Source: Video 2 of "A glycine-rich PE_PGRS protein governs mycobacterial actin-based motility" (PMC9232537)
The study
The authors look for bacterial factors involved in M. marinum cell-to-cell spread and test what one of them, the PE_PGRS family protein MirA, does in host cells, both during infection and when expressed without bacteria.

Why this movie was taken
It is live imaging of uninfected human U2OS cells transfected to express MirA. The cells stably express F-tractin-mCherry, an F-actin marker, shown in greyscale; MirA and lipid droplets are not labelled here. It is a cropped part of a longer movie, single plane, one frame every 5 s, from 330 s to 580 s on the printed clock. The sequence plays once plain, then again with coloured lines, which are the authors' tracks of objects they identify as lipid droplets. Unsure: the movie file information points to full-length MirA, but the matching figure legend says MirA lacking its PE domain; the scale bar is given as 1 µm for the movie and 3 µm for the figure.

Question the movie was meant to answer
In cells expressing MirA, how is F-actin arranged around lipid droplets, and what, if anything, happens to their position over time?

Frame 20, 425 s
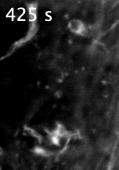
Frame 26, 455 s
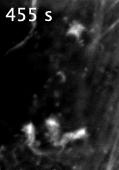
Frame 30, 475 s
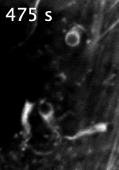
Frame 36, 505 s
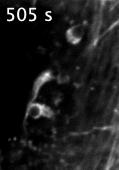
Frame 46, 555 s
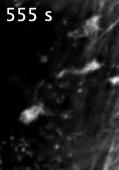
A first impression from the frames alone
Droplet reverses through its own old rear: the shell opens where the previous rear actin had aged. Seen: a dense rear cap (455 s) becomes an even ring by 475-485 s while the old rear actin shrinks to a short strand on the fibre-facing upper side. At 500 s the ring is drawn into a teardrop and opens on that same side, and the droplet then travels out through it toward the fibres. Known: actin shells on beads rupture at a weak point, and pulsatile beads partly keep their direction. Inference: once the front shell stalls the droplet, the older rear actin disassembles first and becomes the new weak side. That would turn a brake into a reversal and give back-and-forth searching instead of persistent travel.

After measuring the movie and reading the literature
Stalled droplet exits near its old tail, once
A fat droplet pushed by actin stalled inside an actin ring and escaped roughly on the side where its old tail had been, but only 4 of 9 such escapes we could score went that way, so the old tail is not shown to set the exit.

The test of the proposed cause came out against it, or could not be made. If a stalled droplet leaves through its old rear because that actin is oldest, exits should favour the old tail. In nine stall-and-escape events, from three droplets in two cells, four exits fell within 45 degrees of it (chance p=0.17), and the mean direction shows no bias (p=0.42). Without the event that prompted the idea it is three of eight. Filament age, shell tension and closure in three dimensions cannot be measured in these movies.

The event itself is real. At 455 s the droplet beside the stress fibres has a dense cap and tail above it and is bare below. By 475-495 s actin surrounds it in the imaged plane, unevenly, and the tail shrinks to a strand. At 500 s the ring becomes a teardrop and opens on the upper right; by 515 s the droplet has moved about 15 pixels, some 1.7 µm if the bar is 3 µm. The exit is about 41 degrees off the old tail axis, an oblique reversal. The drift fits were not all consistent, but the window at the node moved 0.4 pixel or less.

Two measurements in this event cut against the ageing-rear story. Until 495 s the thinnest shell lay opposite the old rear, switching only as the shell opened. And actin was growing on the lower right while the droplet crept backwards inside its ring, so new actin pushing it out is as good an account.

Elsewhere the cycle repeats without a fixed rule. At the start of Movie 1 the same droplet leaves 4 degrees from its old tail; in two other rounds it goes almost straight on, at 156 and 167. The dyed droplet in Movie 3 holds a nearly even ring and opens about 138 degrees away. Time spent ringed does not predict the outcome. Scoring was by eye, not blind; six of nine events belong to one droplet, and three are less secure.

The simplest account is repeated symmetry breaking, known from coated beads, where strong shells break largely independently and a small influence of the old tail keeps direction. Our four backward exits do not fit that last part well, which is the little that is new. The source paper reports sustained motility and scored smaller droplets; Fig. 4b ends before this event, and the supplement passages found concern other measurements. More droplets, in volume with a lipid dye and scored blind, are needed.

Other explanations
1. First reader's mechanism, older rear actin disassembles first and becomes the weak side: about 12% as a general rule. For: tail and 30 deg shell signal fall before exit; 4 of 9 exits near the old tail. Against: thinnest sector opposite the old rear until 495 s; 4 of 9 exits at 132-167 deg; no age marker.
2. New actin on the far side pushes the droplet out; compatible with the best explanation, about 40% that it contributes here. For: 285-315 deg actin rises at 490-500 s and the ringed droplet creeps toward its old rear; the Movie 3 droplet creeps likewise. Against: it does not explain a gap at 30 deg, and Movie 3 then opens the other way.
3. Guidance or tethering by fibres or the residual strand; about 15%. For: the teardrop points along the strand, with the fibre node near. Against: the same droplet left at 249 deg beside the same node.
4. A passing second droplet disturbs the shell: applies to event B2, where another tail touches it; not seen in the target event.
5. Out-of-plane opening; about 15% that it changes the reading. For: single plane. Against: dark core and ring stay sharp at 475-495 s.
6. Drift, splice or saturation; <3%.

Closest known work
Nearest opened: PMC2738636 (passages). Same: actin shell on a nucleating sphere, rupture, repeated shells and pulsatile motion, with largely independent breaks. Differs: ActA beads in vitro and simulation; there the small influence of the old tail keeps direction roughly constant, whereas here 4 of 9 exits go back toward the old tail. PMC9232537 opened: source. PMC3486854 (orientation of ellipsoidal beads) and PMC532387 (Listeria propulsion model): abstracts only, not opened. My searches did not return the classic oil-droplet and saltatory-bead papers, so prior reports of reversals there are unchecked. Left as new: the range of exit angles of re-shelled droplets inside a cell, in 3 droplets.

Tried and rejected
Extracting track dots by colour failed once lines overlapped. Registering the crop to Movie 1 gave r=0.43; Movie 1 is rotated, so events were matched by eye and clock. Wide-window drift fits disagreed with the node window. Hole fits are unreliable after the droplet leaves the shell, from about frame 38. A turn of the same droplet in Movie 1 frames 49-56 was left out because no closed ring formed. Small dim droplets on the left of Movie 1 could not be scored. Ring time as a predictor of reversal: none. Binomial without the claimed event, over Movies 1-2 only: 3 of 7, p=0.24. Movie 4 bead not scored for shell opening.

